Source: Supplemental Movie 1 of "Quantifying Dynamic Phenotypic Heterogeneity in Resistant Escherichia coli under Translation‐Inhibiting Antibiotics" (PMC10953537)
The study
The authors grow chloramphenicol-resistant Escherichia coli K-12 in different concentrations of chloramphenicol (Cm), an antibiotic that blocks translation at the ribosome. They use time-lapse microscopy to follow growth rate, gene expression and cell shape in single cells. The strain carries a YFP fusion to the gene cspC and a CAT gene, whose product detoxifies Cm.

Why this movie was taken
It is part of the real-time observation of single positions at 0.9 mM Cm, just below the stated minimum inhibitory concentration of 1.0 mM. It is a single bright-field panel, so YFP is not shown; a separate movie shows the fluorescence field. Cells are held under an agarose pad in a flow chamber (FCS2) at 37 °C, supplied with M9 glucose medium containing Cm, and imaged with a 100x oil objective. In the study images were taken every 12 min for 30 to 35 h. The file has 30 frames with no clock or scale bar, and whether each frame is one 12 min step is not stated.

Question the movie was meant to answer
How do the cells at this position behave over time at this drug concentration, in growth, division and shape, and do they all behave alike?

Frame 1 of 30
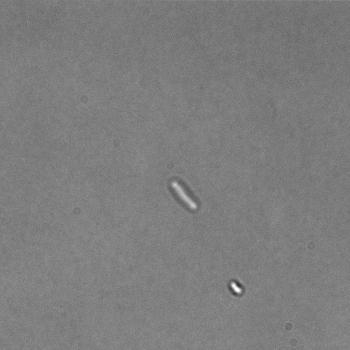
Each E. coli cell here is in a race between a drug that stops its ribosomes and an enzyme that those same ribosomes must make. Chloramphenicol (Cm) diffuses in and binds the large ribosomal subunit, blocking peptide bond formation. CAT acetylates the drug, using acetyl-CoA, so that it no longer binds. Because CAT is itself a translated protein, a cell that keeps translating can keep clearing drug, while one that falls behind makes less CAT and may stall. In other work on CAT-bearing E. coli, this feedback let growing and arrested cells coexist at one Cm dose. At 0.9 mM, just under the inhibitory limit, small differences between cells could decide the outcome, and the movie tests this through elongation, division and shape.

At the start, the position holds one well-separated founder, an intact, slightly curved rod several times longer than wide. It shows no clear midcell constriction, so it has not visibly begun to divide. A much shorter, strongly refractile body lies apart from it; this may be a small, dense or non-growing cell, or a particle. Bright-field contrast reports outline and density, not translation, so one frame cannot tell whether either is growing.

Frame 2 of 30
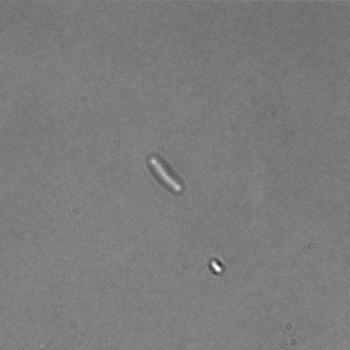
The rod is growing, so its ribosomes are still making enough protein to enlarge the cell despite the drug. It has lengthened by roughly a sixth to a fifth at nearly constant width, the usual E. coli pattern, in which MreB-guided synthesis inserts new peptidoglycan along the side wall. Sustained growth at 0.9 mM fits CAT keeping free Cm inside the cell low enough for translation, though CAT is not seen here and one interval could also reflect residual growth before the drug takes full effect. No constriction has appeared, so division has not visibly started. The curve is slightly more pronounced, perhaps because growth is uneven between the two sides or the pad constrains it.

The short refractile body has not measurably lengthened, which fits an arrested or dead cell, or a particle. Both objects shifted together, so this is field drift, not swimming. Without a known frame interval, the growth rate cannot be given in minutes.

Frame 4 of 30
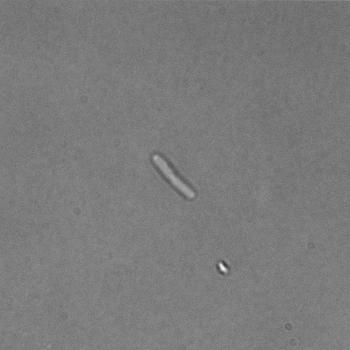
The founder is still growing, so translation has outlasted the first interval and residual growth is a weaker explanation. It has added a quarter to a third to its length over two intervals, about 13% in each. That is somewhat less than in the first interval, but a focus change between the views leaves the dip uncertain. Sustained elongation like this is what a cell would show if CAT cleared Cm about as fast as it entered and growth did not dilute CAT too quickly, though the enzyme is inferred here.

New wall has gone mainly into length, as width has hardly changed. A faint narrowing near midcell could be an early constriction, where FtsZ would organise septal wall synthesis, but it is too slight to call division. The rod looks straighter, so the stronger curve noted earlier was not a lasting trend; its duller interior may reflect focus rather than density.

The refractile body still has not elongated, so only the rod is demonstrably growing.

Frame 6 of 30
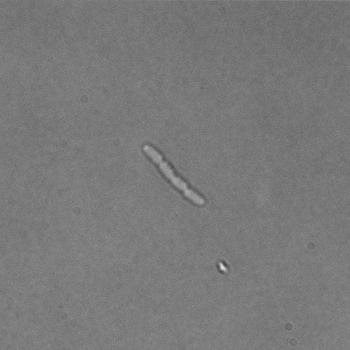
The founder keeps enlarging without separating, so growth is running ahead of division and the cell is becoming a short filament. It has gained roughly two-fifths in length over two intervals, about a fifth in each, with no sign that Cm is overtaking translation.

The cell now narrows at three sites, marking out four segments of similar length. The midcell narrowing, already clear one interval ago, persists at about the same width. Two new constrictions, near one quarter and three quarters of the length, are now slightly tighter. In other work on long E. coli, Min oscillations split into a pattern with several division-inhibitor minima, so FtsZ rings can form at more than one site, between segregated nucleoids. That probably explains the spacing, though uneven bulging of the wall could look similar. The delay in division may reflect Cm limiting division proteins more than wall growth, but neither is measured here.

The refractile body remains unchanged in length.

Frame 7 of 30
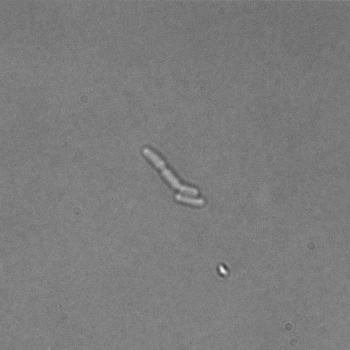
The founder has turned growth into division: its end segment has separated at the three-quarter constriction and now lies beside the neighbouring segment as a rod with two rounded poles. This shows that the constriction was a real division site rather than uneven bulging. FtsZ-organised septal synthesis probably built the new poles, and amidases then cut the peptidoglycan between them. Continued elongation against the agarose probably pushed the freed cell sideways.

The remaining chain narrows more clearly at the quarter site and bends sharply near the founder's original midcell. That bend falls where the midcell constriction lay, suggesting a septum there too. Division looks delayed but not blocked, making persistent filamentation less likely.

Summed along all segments, length rose by roughly a sixth, so division came without an obvious growth pause. At least two cells now exist, possibly up to four. The refractile body still shows no growth.

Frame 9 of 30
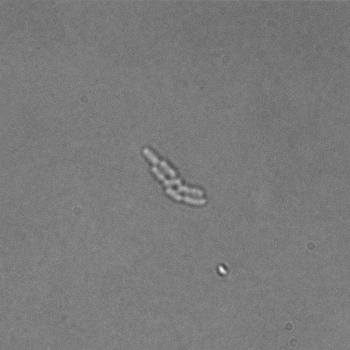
The lineage is now dividing faster than it adds length, clearing the earlier division delay. The four quarter-length segments have become about seven short units, while their combined length rose by only about a third. The quarter-site constriction separated first. The upper daughter then split, and its inner half now lies beside the neighbouring cell. The middle segment bends at its own middle, and the first-freed cell has narrowed deeply there, though some joins may not be fully severed.

Average unit length has therefore fallen, so the early filament was probably a temporary mismatch; lasting loss of division proteins to Cm now looks less likely. Near-synchronous septation suggests that these close relatives inherited enough CAT and division machinery. The segment beyond the founder's midcell lags, with only a faint narrowing, perhaps a small timing difference rather than a drug effect.

Sister cells fold alongside each other as elongation pushes against agarose and neighbours, beginning a two-row microcolony. The refractile body still shows no growth.

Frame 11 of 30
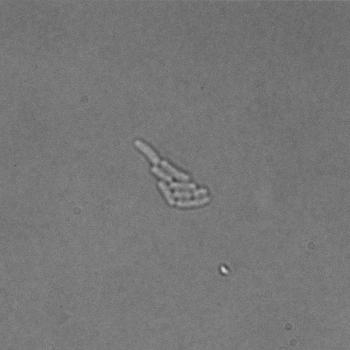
The microcolony has moved from a burst of division into a phase of elongation, with all eight founder descendants still making enough protein to support growth. Combined cell length rose by roughly two-fifths to a half while the count went only from about seven to eight, so mean cell length has recovered. The pace is close to the fifth or so per interval seen before, so Cm is not visibly overtaking CAT in any branch.

The one new division is in the lagging segment, now two short cells, which supports a timing difference rather than a drug block. Its outer daughter is the shortest cell, while the outermost cell at the opposite end is among the longest, consistent with sisters and cousins drifting apart in their division cycles.

Elongating cells now push past one another and stack into parallel rows, turning one of the first-freed pair steeply against its sister. That rearrangement is probably mechanical, from crowding and pad friction. The refractile body remains unchanged.

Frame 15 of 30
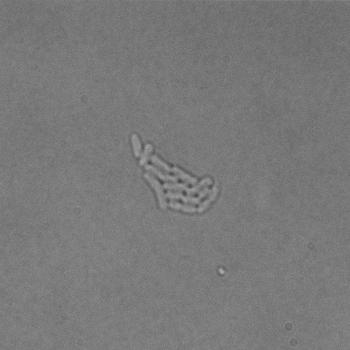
Growth is continuing but has slowed, and the relatives no longer behave alike. Cells rose from eight to about fifteen, with most separations early in the interval, including the long outermost cell. Combined size rose only about 1.6-fold over four intervals, roughly 10% in each after the first, against roughly twofold at the earlier pace. Softer focus and touching outlines make this approximate, and uneven frame spacing could contribute.

The outermost daughter has barely elongated since birth, while the steep cell along the colony's flank lengthened by about half without clearly dividing. All presumably see similar Cm, so differences in CAT or ribosome state could explain the contrast, though neither is measured; division timing or local friction could contribute. My earlier reading that no branch was being overtaken by Cm is now less secure.

The outermost cell's sister swung across the chain, probably buckling under axial push, and short cells at the opposite end fanned outward. The refractile body still has not elongated.

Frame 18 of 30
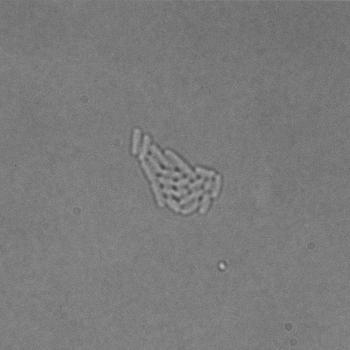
The microcolony is still growing, but more slowly than its founder did, so the earlier slowdown was not just one poorly focused view. Its covered area rose by only about a quarter over three intervals, against roughly 1.7-fold at the early pace. Cm may now be limiting translation more strongly, although packing and uncertain frame spacing make the rate approximate.

Growth remains uneven, but the flank cell has lost its lead. It lengthened by only about a fifth, without a clear separation, while the outermost cell gained about a tenth to an eighth. Both lagged behind the group's expansion; they look slow but intact, and neither is clearly stalled. Differences in CAT or ribosome supply could explain the lag, but were not measured.

Division continues: the curved outer segment at the opposite end separated early, and the count has reached roughly 20. Short central cells now form a compact mosaic, and rods at that end have fanned outward, probably relieving growth pressure. No widespread filamentation or lysis is visible, and the refractile body still has not elongated.

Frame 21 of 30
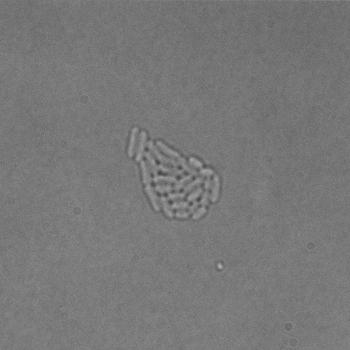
The microcolony keeps growing and dividing at its reduced pace, so Cm is restraining these cells without stopping the group. Covered area rose by only about a fifth to a quarter over three intervals, similar to or slightly below the previous gain. That fits CAT sustaining partial translation, although packing makes area an imperfect proxy for biomass. Expansion is uneven: cells in the middle and toward the base spread apart by nearly a quarter in area, while those near the narrow tip spread very little.

The two slow cells now differ. The outermost cell lengthened steadily by about a sixth, nearly matching the neighbour that slid in beside it, so it is slow but growing. The long flank cell now appears as two rods in line, making division delay more likely than lasting filamentation. Together the pair is hardly longer than the single cell was, so this branch has divided without visibly elongating.

A long cell on the opposite upper edge buckled and separated into two short cells, one pushed outward, while curved rods at the base resolved into shorter units. The colony has rounded as crowded cells realign. No lysis is visible, and the refractile body still has not elongated.

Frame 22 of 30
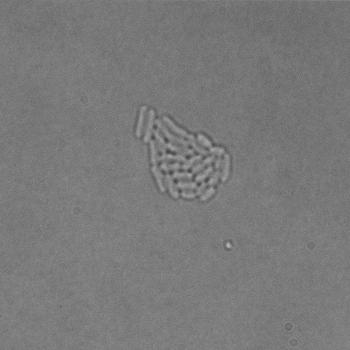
The microcolony keeps adding mass slowly, with no clear new separation, so this short interval is mainly elongation. The colony's long dimensions grew by about 3 to 4%, or roughly 6 to 8% in area. That matches the recent per-interval pace and suggests that translation under Cm is holding at a reduced level, without recovering or collapsing.

The two rods at the narrow tip each lengthened by roughly 5 to 10% and stay side by side, further evidence that the outermost cell is growing. The short cell pushed out on the upper edge also seems slightly longer, so it probably resumed growth after division. The two flank rods now meet at a sharper, slightly offset junction, strengthening the case that they have divided. The curved cell on the opposite flank hardly lengthened, but one interval is too short to call it arrested.

Internal cells largely keep their neighbours, and no lysis is visible. Colony and refractile body moved together, again stage drift.

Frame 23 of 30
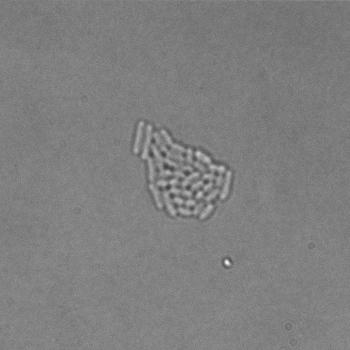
Division has resumed while the microcolony keeps growing slowly, so Cm still permits both wall growth and septation here. The colony's covered area rose by roughly 5 to 6%, close to or slightly below the last interval's pace, with a focus change blurring the comparison.

The long rod along the upper edge, smooth before, now kinks sharply and reads as two cells, while a short cell beside it stands across the row. Growth pressure probably bent the rod at a nearly finished septum, as in earlier separations. Near the base, a single-looking rod has resolved into two short units; sharper focus may simply have exposed an older septum.

The curved flank cell has straightened and opened a gap at its pole without measurably lengthening. Its curvature was therefore at least partly imposed by neighbours, and it may be growing slowly. The tip pair gained only a few percent. No lysis is visible, and the refractile body's stronger brightness probably reflects focus rather than growth.

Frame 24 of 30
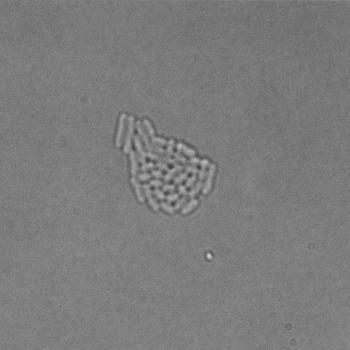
The microcolony is still growing at its restrained pace, so Cm has neither recovered its grip nor lost it. The colony's long dimensions rose by about 3%, or roughly 6% in area, within the range of recent intervals. CAT presumably still supports partial translation in most cells.

Last interval's separations are holding up. The two short units at the base have tilted apart into a shallow V, and the kink in the upper-edge rod persists, so both were probably real divisions. A deeper notch at the far upper corner may mark another septum, but softer focus leaves that open.

Elongation stays uneven: the isolated base rod gained perhaps a tenth, the inner tip cell nearly that, and the outer tip cell almost nothing measurable. One interval cannot separate a drug effect from measurement error. The opposite flank cell gained about 5%, favouring slow growth over arrest.

No lysis is visible, and the refractile body has only drifted with the field.

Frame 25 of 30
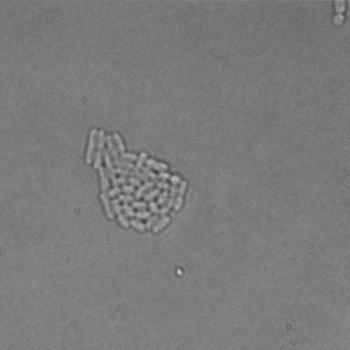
The opposite flank cell has probably turned its slow growth into division, so Cm had delayed this cell at most, not arrested it. Smooth along its length one interval ago, it now bends at a notch near midcell and reads as two short cells end to end. FtsZ-guided septation probably weakened that site and growth pressure then bent it, as in earlier divisions.

At the narrow tip, the inner rod now shows a kink near its middle, perhaps an early septum, while its outer neighbour stays unbroken and has gained roughly 5%, so neighbours remain out of step in the cell cycle.

The colony's long dimensions grew by about 2 to 4%, or some 5 to 6% in area, so CAT presumably still supports partial translation. No lysis is visible.

A large stage shift has brought a second chain of at least two cells to the field's edge, probably another lineage, whose growth cannot yet be judged. The refractile body has not elongated.

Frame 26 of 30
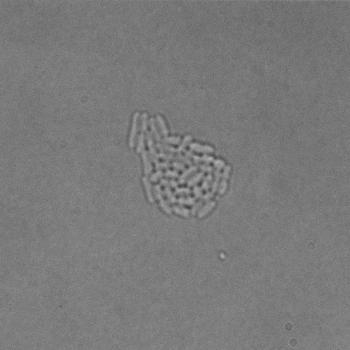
The microcolony is still growing slowly, and the inner rod at the narrow tip has probably completed its septum. Its kink has become a clear offset, so it now reads as two short cells in line, supporting last interval's suspicion of early division. The unbroken rod beside it gained at most a few percent, so these neighbours, presumably in similar Cm, remain out of step.

The opposite flank's division is also holding up, with the daughter nearer the base now more sharply outlined. The isolated base rod and a rod on the upper edge lengthened a little. The lower flank rod below the tip has not measurably lengthened since its pair separated, so it may have stalled. The short cell standing across the upper row has tilted, probably as neighbours push on it.

The colony's area rose by about 5 to 7%, in line with recent intervals, and cells toward the base spread apart faster than those near the tip. CAT presumably still sustains partial translation. No lysis is visible. Stage shift has carried the second chain out of view, leaving its growth unknown.

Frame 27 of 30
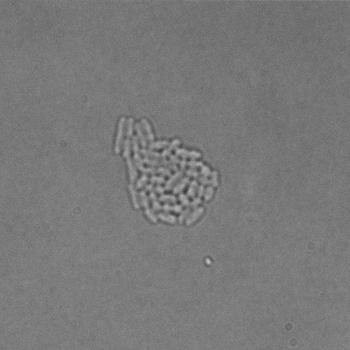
The microcolony is still elongating slowly. Its long dimensions rose by about 2 to 3%, or roughly 5% in area, within the recent range. Partial translation, presumably protected by CAT, is therefore holding, with no return to the founder's faster pace.

The two latest divisions now look firmer. On the opposite flank, the daughter nearer the base has shifted inward and has a clearer gap from its sister, and the two halves of the inner tip rod remain offset. The unbroken outer tip rod gained perhaps 2 to 3%, still growing without visible septation. The long rod on the upper edge shows a faint new notch, possibly an early septum.

The short cell across the upper row leans further over, probably because its neighbours' growth is pushing it into line. Central cells mostly keep their neighbours, no lysis is visible, and the refractile body has only drifted.

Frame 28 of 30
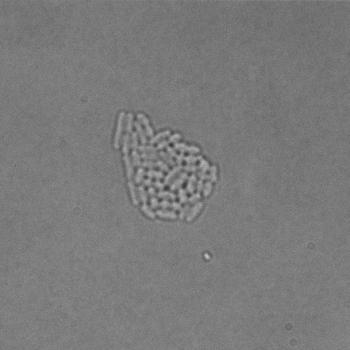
The microcolony is still growing slowly, and much of that growth shows up as cells pushed into new positions. Its long dimensions rose by about 1 to 2%, or roughly 2 to 4% in area. This is at the low end of recent intervals and within outline error, so it does not show that Cm is gaining on translation.

The short cell on the upper edge now lies much more nearly along the row, as its leaning predicted. The rod beside it, toward the tip, has been pushed outward and arched, probably by pressure from growing cells inside. On the flank below the tip, the stepped file of rods has straightened as gaps beside it narrowed, which is probably also mechanical.

A rod along the base gained perhaps a tenth, while the isolated base rod and the outer tip rod hardly changed, so elongation remains uneven. The faint notch on the long upper-edge rod persists without clear separation. No lysis is visible.

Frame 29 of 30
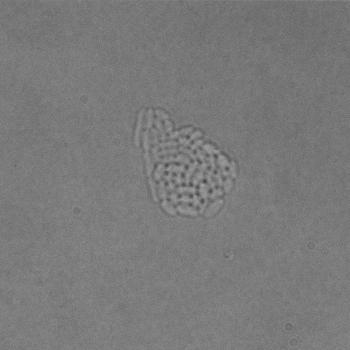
The microcolony shows no measurable overall expansion in this interval, but a focus shift has softened its outlines, so neither continued growth nor arrest can be read from its size. Cells in the middle and toward the base may still be spreading slightly, while the narrow tip is not. Whether partial translation, presumably protected by CAT, has changed is therefore unknown here.

On the upper edge, the arched rod has moved slightly farther outward, and the short cell beside it remains nearly aligned with the row. That persistence suggests growth pressure from inside is still moving these peripheral cells. The outer tip rod remains unbroken.

More dark junctions appear among the central cells, but they may be existing gaps brought out by focus, so they cannot be counted as new divisions. The apparent widening of the isolated base rod is equally uncertain as swelling. No cell has clearly lysed, and the refractile body's abrupt fading, with the same focus shift, is not evidence of death.

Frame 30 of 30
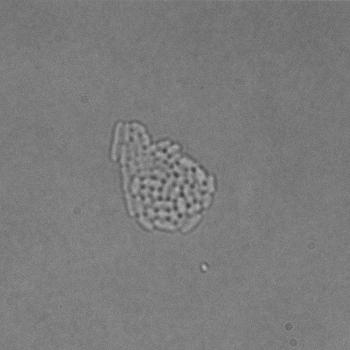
The microcolony ends the movie intact but expanding very little. It looks about 3% larger in area than in the preceding soft-focus view, yet only about 1% larger than in the last comparably sharp view two intervals ago, against 4 to 6% per interval before. Cm may be tightening its hold, or growth may be going into crowding or stacking out of the plane. The isolated base rod and the outer tip rod each lengthened by a few percent over those two intervals, so wall growth has not stopped everywhere.

With sharper outlines, the isolated base rod is slim again, so its apparent widening was focus rather than swelling. Many dark central junctions persist, fitting gaps between the poles of short, packed cells, but they do not date individual divisions. The outer tip rod has a faint irregularity near its middle, perhaps an early septum.

Overall, one founder has produced several dozen mostly short cells. Relatives differ in elongation and division timing. The lower flank rod has hardly lengthened since it was formed and is the best candidate for a stalled cell; none is clearly filamentous or lysed. The refractile body has brightened again without elongating, so it remains a non-growing cell or particle. Whether the slowdown reflects Cm or crowding is unresolved.

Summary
Chloramphenicol (Cm) blocks ribosomes, while CAT, itself made by ribosomes, detoxifies the drug, so continued growth implies that translation is surviving. One rod-shaped founder lengthened by about 18% per interval from frame 1 to 6, becoming a short filament with constrictions at midcell and near its quarter points. It began separating by frame 7 and gave about seven short cells by frame 9 and eight by frame 11. Growth slowed to about 10% per interval by frame 15 and 4–7% from frame 18 to 28, while cells kept dividing, buckling at septa and packing together; area rose only about 1% over the last two intervals. Several dozen mostly short cells remained at frame 30, and none had clearly lysed. CAT probably protected partial translation throughout, but neither was imaged. If frames are 12 min apart, the movie spans about 5.8 h, with size doubling in about 50 min early and two or more hours late. That spacing is unconfirmed.

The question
The movie answers this partly. At 0.9 mM Cm, this founder and its descendants grow and divide: elongation without separation (frames 1–6), a burst of division (7–11), then slower growth with continuing division (15–30). They stay rod-shaped, and the early filament resolves. They do not behave alike. From frame 18 to 28, cells toward the base spread to about twice their area while those near the tip spread little. The outer tip rod still lengthened by about two-fifths without dividing, but the lower flank rod hardly lengthened after its birth by frame 19 and may be stalled. The refractile body never elongated, but may not be a cell. Founders also differ: in the companion Movie 3, also at 0.9 mM, a founder divides once and its two daughters then stay near-constant in size from about frame 11 to 30. An uncertain frame interval, crowding and focus limit rate comparisons.

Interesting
First, the founder reached about four segments before separating, and its descendants became much shorter (frames 6–9). Division may have lagged growth during adaptation to the pad or Cm. The pattern is clear, the cause uncertain. Imaging FtsZ and nucleoids in many founders, with and without Cm, would test this.

Second, expansion slowed after frame 11 and was nearly level over frames 28–30. Cm may have tightened its hold, but crowding, or cells tilting or stacking out of plane, could also reduce area growth. I am fairly sure of the slowing and unsure why. Z-stacks, no-drug controls and a translation reporter would separate these.

Third, the colony divides into a faster base and a slower tip. In the companion fluorescence movie, mean CspC-YFP signal roughly doubled in the base third from frame 16 to 30 but rose only about a third in the tip third, so the slower side also carries less reporter. Inherited differences in translation or CAT could link the two, but stacked cells would also brighten the base. Confidence is good for the contrast, low for the cause. Membrane-stained 3D imaging, lineage tracking and a CAT reporter would help.

